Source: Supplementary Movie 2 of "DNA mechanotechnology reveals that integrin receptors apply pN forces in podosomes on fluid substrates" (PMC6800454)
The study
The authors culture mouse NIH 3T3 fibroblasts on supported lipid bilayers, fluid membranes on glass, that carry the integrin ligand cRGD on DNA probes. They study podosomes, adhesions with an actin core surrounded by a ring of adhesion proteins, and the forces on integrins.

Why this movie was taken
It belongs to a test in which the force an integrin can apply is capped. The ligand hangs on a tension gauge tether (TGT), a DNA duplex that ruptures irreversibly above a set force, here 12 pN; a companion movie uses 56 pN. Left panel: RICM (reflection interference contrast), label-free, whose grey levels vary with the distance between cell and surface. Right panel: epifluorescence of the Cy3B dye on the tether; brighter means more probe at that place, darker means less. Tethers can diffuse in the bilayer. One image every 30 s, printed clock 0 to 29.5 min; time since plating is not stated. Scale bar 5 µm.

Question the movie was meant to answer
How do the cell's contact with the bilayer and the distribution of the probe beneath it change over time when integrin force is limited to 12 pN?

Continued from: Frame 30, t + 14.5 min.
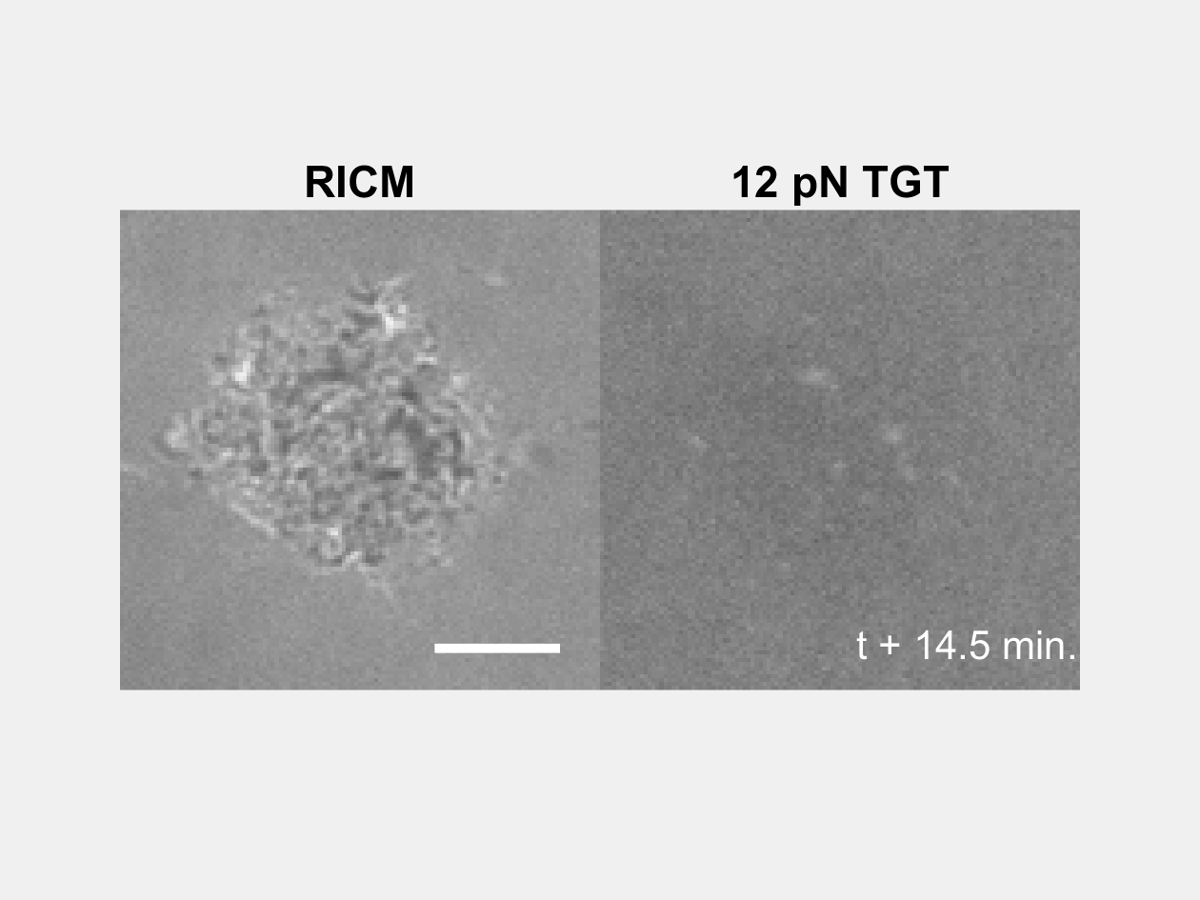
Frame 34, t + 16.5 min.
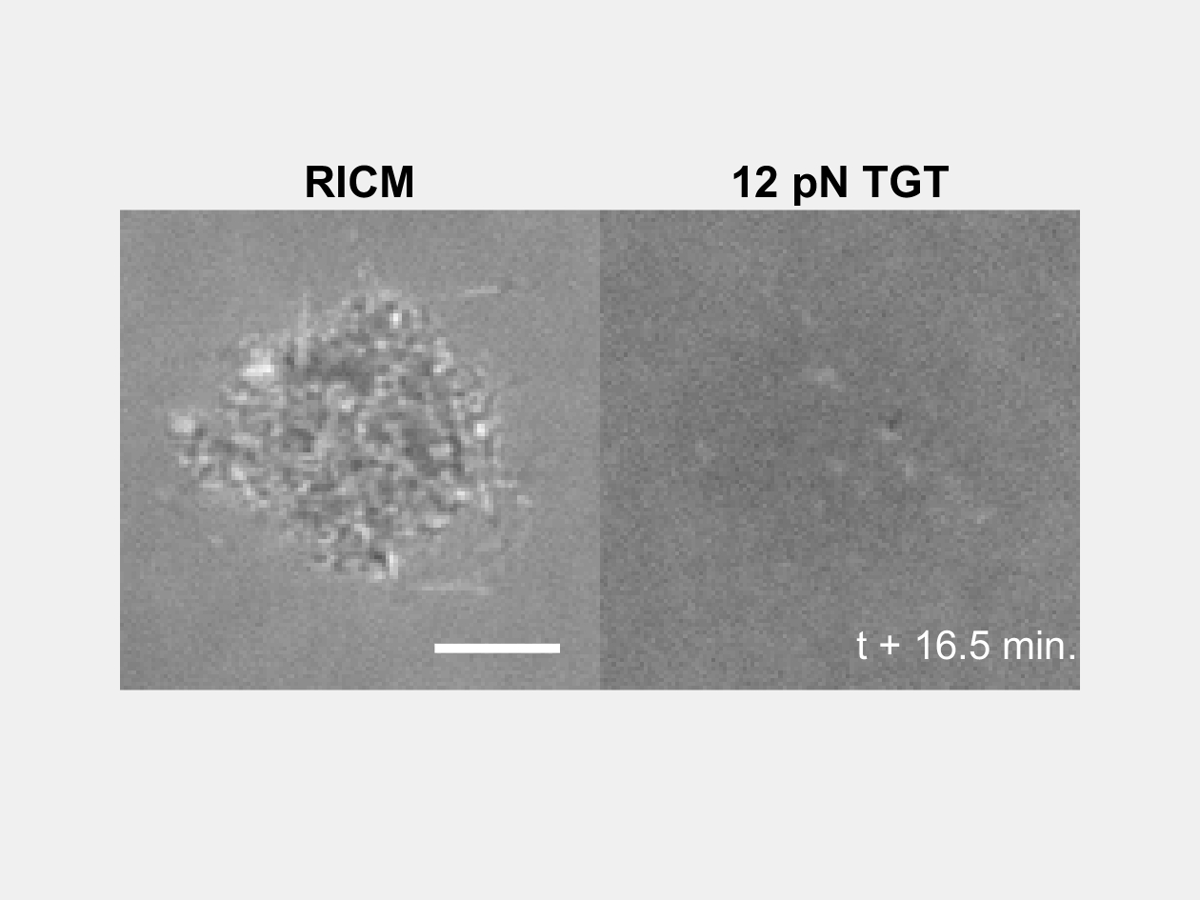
The integrin cluster opposite the side lobe is changing into something new: probe is being cleared from its edge, probably by the first actin core of a small podosome. Barely detectable at 16.0 min, a compact probe-poor spot, roughly 0.6 µm across, is now clear, with a remnant of bright tether about 0.5 µm to one side. It lies beneath a relatively dark part of the RICM contact, so the membrane is close there. In other fibroblasts on RGD bilayers, actin polymerising within a solid ligand cluster forms such a core and pushes RGD below background under the closest contact (PMC7070051). Actin is not labelled here, and integrins exceeding 12 pN could also be shearing tethers, losing dye if it leaves with the ruptured strand. Because the bilayer is fluid, intact tethers should refill such a gap within seconds unless exclusion or removal continues. No bright ring surrounds it.

The streak nearer the side lobe keeps its length, about 1.6 µm, beneath its lasting dark contact. Faint ligand spots now reach toward the margin beyond the dark spot, suggesting weak capture there. Several micron-long processes keep changing, with little further spreading.

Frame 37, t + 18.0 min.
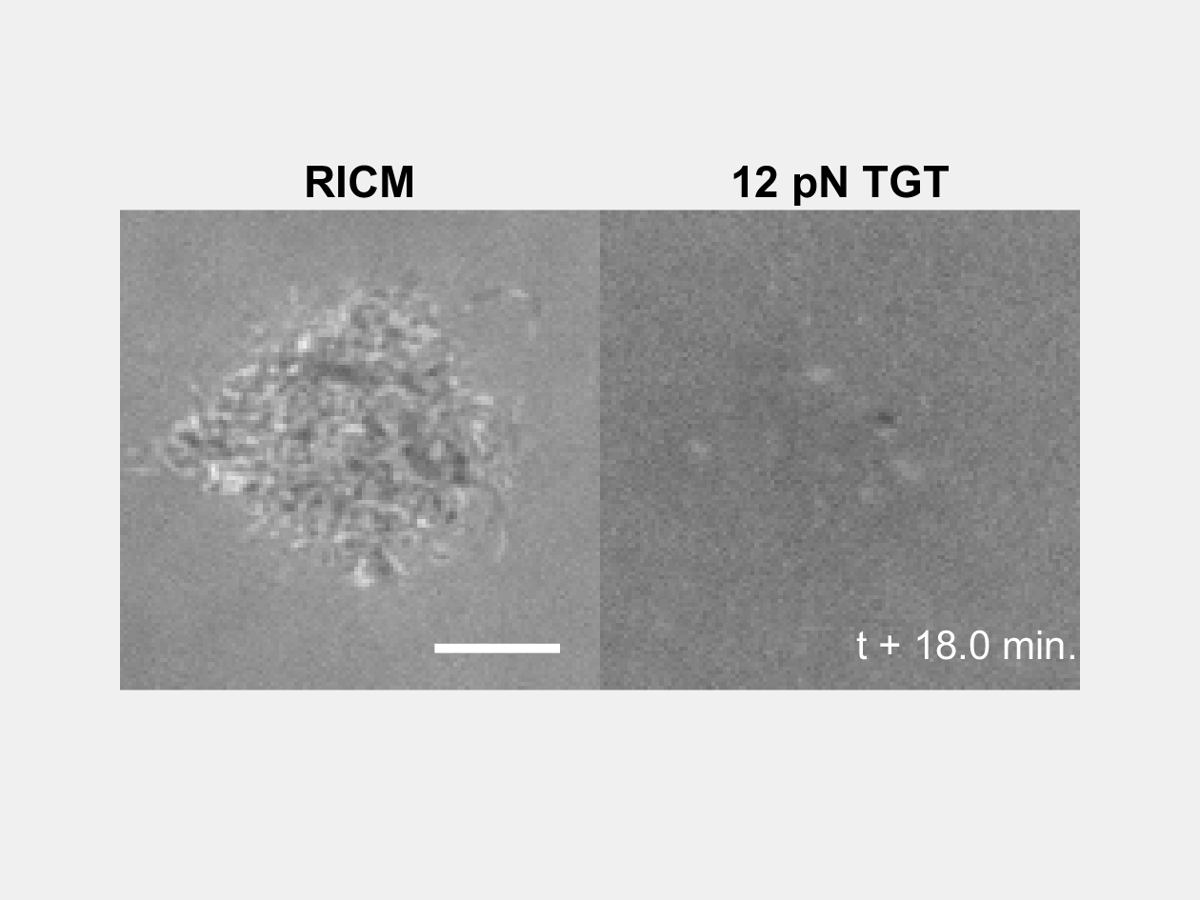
The probable podosome core opposite the side lobe is holding: something there is continuously keeping tether out. The probe-poor spot has stayed in nearly the same place since 16.5 min, deepened until 17.5 min, when probe was nearly 30% below its surroundings, and is now slightly elongated, about 0.5 by 0.8 µm. Since intact tethers should diffuse back within seconds, a single burst of rupture would not explain this. A protruding actin core excluding probe fits best, because the spot stays under the darker part of the contact and such cores leave RGD bilayers intact in other work (PMC7070051); integrins that keep shearing newly captured tethers remain possible. No bright ring encloses it, although a weak ring around so small a core could be hard to detect.

Integrins are meanwhile redistributing ligand. The cluster at the spot's edge has dimmed to a remnant, while another about 2 µm away has brightened, and the one nearer the side lobe keeps its ligand. The faint spots toward the margin were transient. Long, curved processes appeared by 17 min and have since shortened or lifted, with little further spreading.

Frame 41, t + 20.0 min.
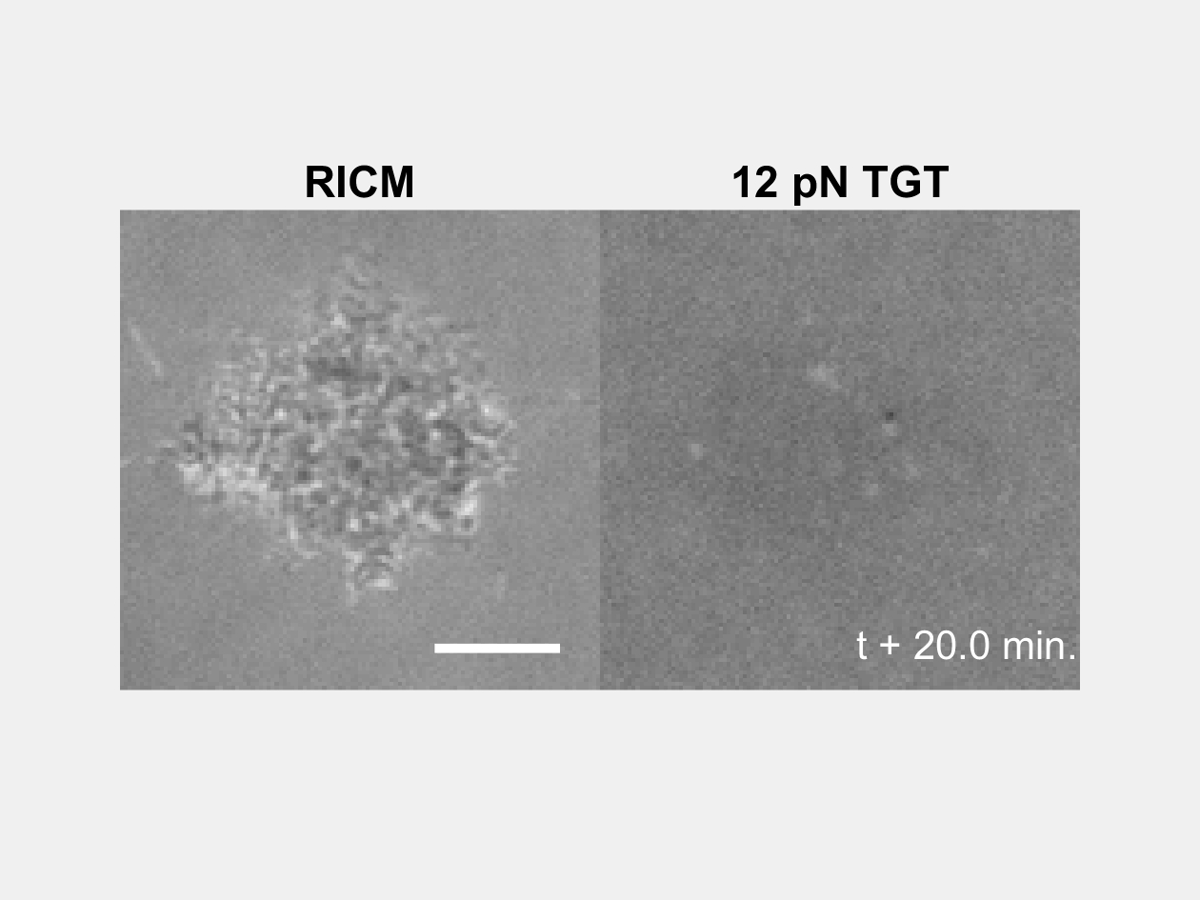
The probable core opposite the side lobe is weakening and recovering rather than maturing. The probe-poor spot shrank from about 0.8 to 0.6 µm long and lost about half its depth by 18.5 min; since then it has deepened again without widening, now about 0.4 by 0.6 µm, almost in place. A small tether spot still sits about 0.6 µm away, the remnant of the cluster in which the gap opened. Exclusion by an actin core with bound integrins at its edge could give this pairing, but so could repeated shearing beside surviving bonds. The ligand lies on one side only, and the nearby close contact has loosened from a compact patch into a broken, curved pattern, so the structure is not growing into a large podosome.

Integrins at the cluster nearer the side lobe keep their ligand beneath a lasting dark contact, and the lobe's own spot persists. The cluster about 2 µm from the gap has dimmed.

A process about 4 µm long appeared near the side lobe by 19 min. Only its outer part remains in RICM view, so the rest has probably lifted. The margin between the lobe and the opposite side has tapered outward by about 1 µm, without ligand gathering there.

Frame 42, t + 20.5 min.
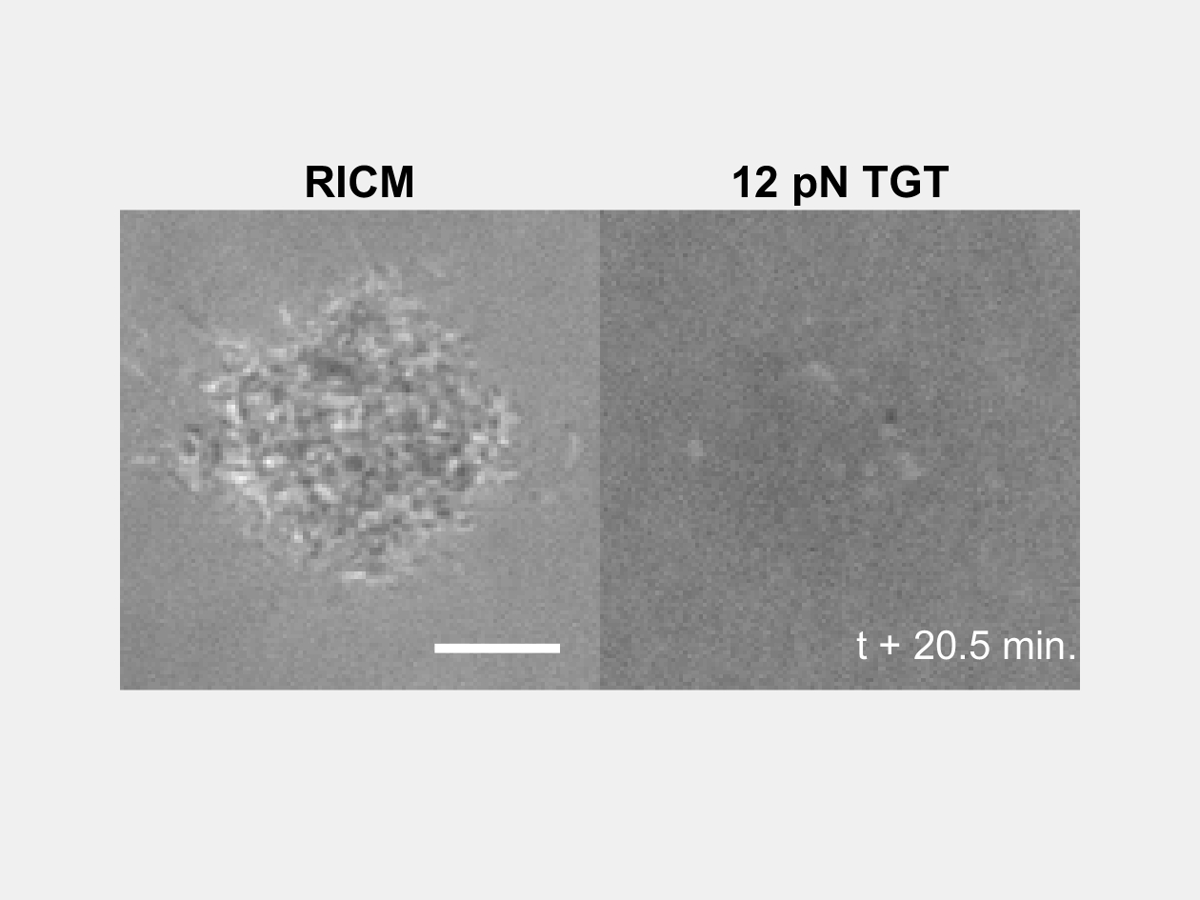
The integrins are regaining ligand near the probable core opposite the side lobe, while the cell's loosely held edge pulls back or lifts. The tether spot about 2 µm from the probe-poor spot, which had dimmed by 20 min, has brightened again to about its earlier level, so capture and loss there fluctuate around a balance. The probe-poor spot itself is unchanged in place, size and depth, with its adjacent tether spot still on one side only. An actin core, or repeated rupture, is therefore probably still keeping tether out, without a ring.

At the cluster nearer the side lobe, ligand remains elongated, about 1.6 µm long, beneath its lasting dark contact and with no probe-poor centre, so it stays a ligand cluster rather than a podosome.

The tapered margins on the two flanks have shortened by roughly 0.5–1 µm, and contact at the base of the lobe has broken up, yet the lobe's ligand spot remains. Short processes now fringe much of the edge. The finer membrane texture could partly reflect focus.

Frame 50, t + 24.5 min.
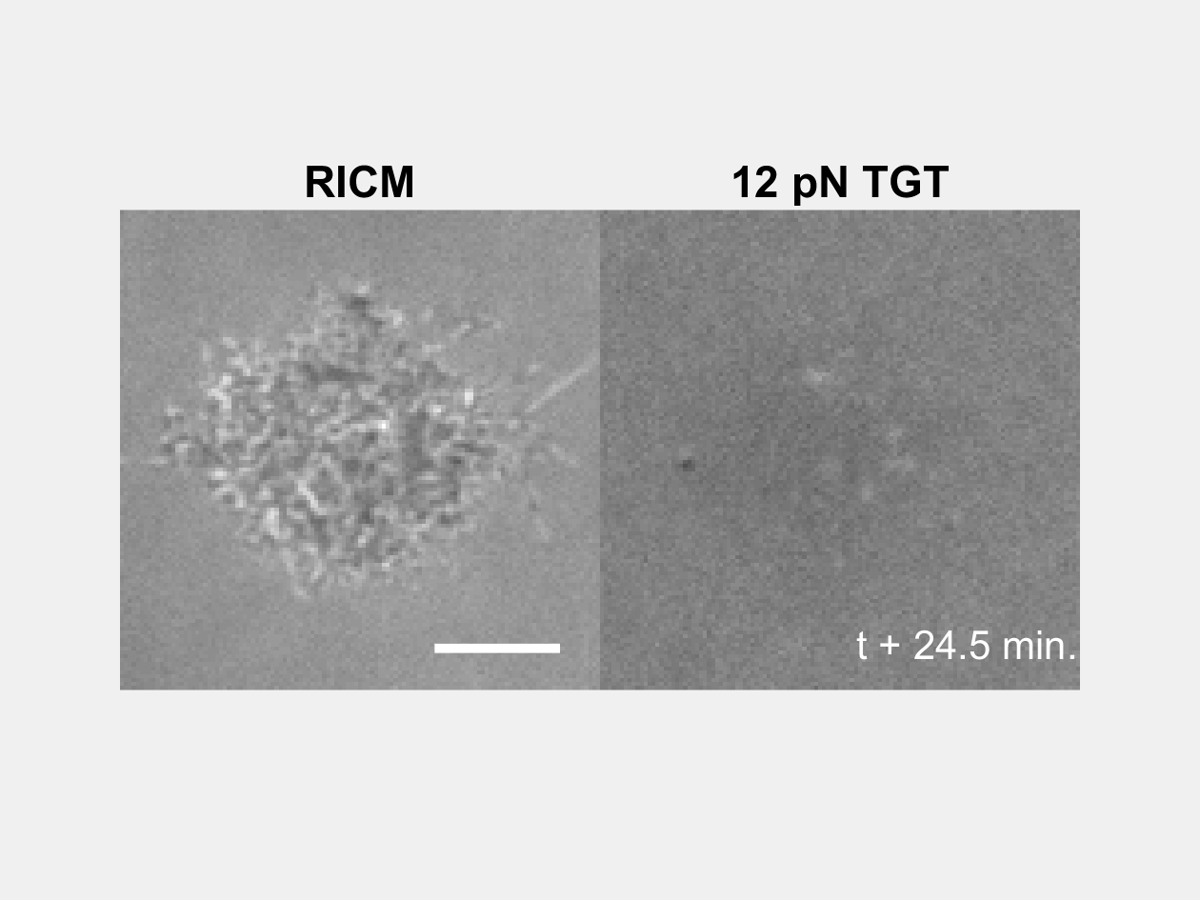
One probable podosome core has ended and another has begun at a different integrin cluster. Opposite the lobe, the older probe-poor spot lasted until about 23 min, some 6.5 min in all, drifting about 0.3 µm near its end, then refilled, leaving faint ligand spots. At the side lobe, ligand faded from 21 min; at 24 min a probe-poor spot appeared at that cluster's edge, and it is now clear, about 0.4 by 0.6 µm.

Refilling fits a fluid bilayer resupplying tethers once local activity stops, and argues against a lasting bilayer defect. Because both gaps opened at existing ligand clusters, integrin-linked activity is likely: most simply an actin core assembling within the cluster, or repeated shearing above 12 pN. The dark contact opposite the lobe is now a broader band although its gap has closed, so tight apposition alone does not explain exclusion, and the new gap is not yet under an especially dark contact.

The cluster nearer the lobe keeps its elongated ligand and dark contact, with no core or ring. Long processes now extend from the opposite margin without visible ligand capture.

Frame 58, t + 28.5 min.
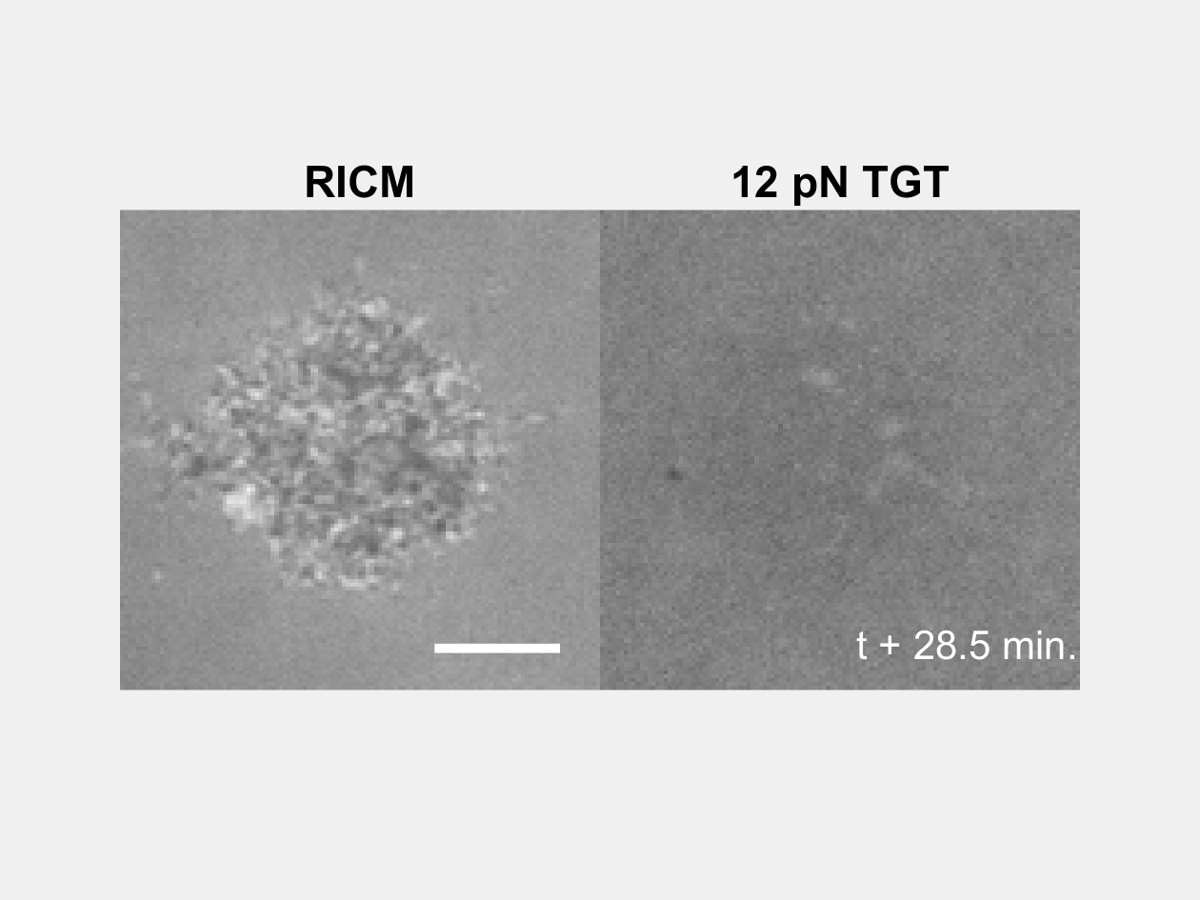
The probable core beneath the side lobe has lasted over 4 min and moves with the cell. The probe-poor spot crept about 0.5 µm away from the lobe's fading ligand spot by 26 min, then after 27 min about 0.5 µm toward the lobe's tip. From about 25.5 min, a minute after the gap became clear, it has lain under some of the closest contact in the footprint, and a small dark contact covers its new position. This tightening and shared movement link the gap to a cellular structure and argue against a fixed bilayer defect. An actin core pressing on the membrane explains both; migrating integrins that keep shearing fresh tethers would look similar. Still no bright ring surrounds it, and the lobe's ligand spot is nearly gone.

The cluster nearer the lobe keeps its ligand beneath its lasting contact. Opposite the lobe, spots now join into faint, branching streaks with arms about 2–3 µm long, perhaps as integrins and mobile tethers align along actin bundles or membrane folds.

Long processes kept turning over, and a bright patch beside the lobe is probably a bleb or lifted edge. The footprint has changed little since about 17 min.

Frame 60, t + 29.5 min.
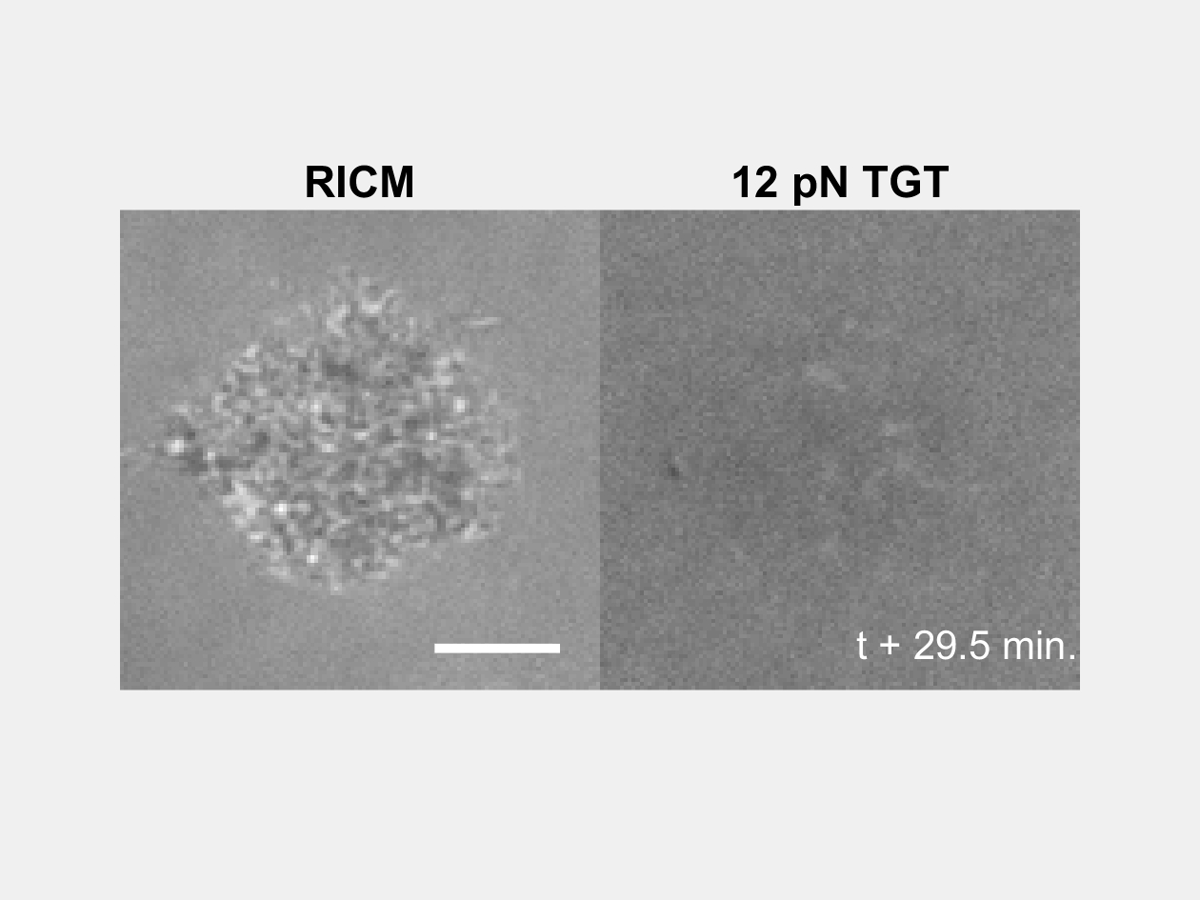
The system ends with its second lasting probable podosome core still small. Beneath the side lobe, tether is still being kept out of an elongated spot about 0.4 by 0.8 µm, with faint brightening on one side only. The lobe's dark contact has broken into separate patches extending about 0.5–1 µm farther toward its tip, yet the gap still lies under one of the darkest points in the footprint, as expected of a core pressing on the bilayer. The cluster nearer the lobe keeps diffuse ligand, and the branching streaks opposite have weakened, so those bonds were probably rearranging or turning over. The bright patch beside the lobe has flattened, as expected of a shrinking bleb.

Over the whole movie, three probe-poor spots formed: one lasted about a minute, one about 6.5 min, and this one at least 5.5 min. None grew or gained a ring, and the footprint enlarged only modestly. The authors describe podosomes on 12 pN tethers as small and short-lived, which fits. In their 56 pN companion movie, probe-poor spots are larger and deeper and persist throughout. Integrins therefore probably need more than 12 pN to enlarge and stabilise podosomes, rather than to start them.

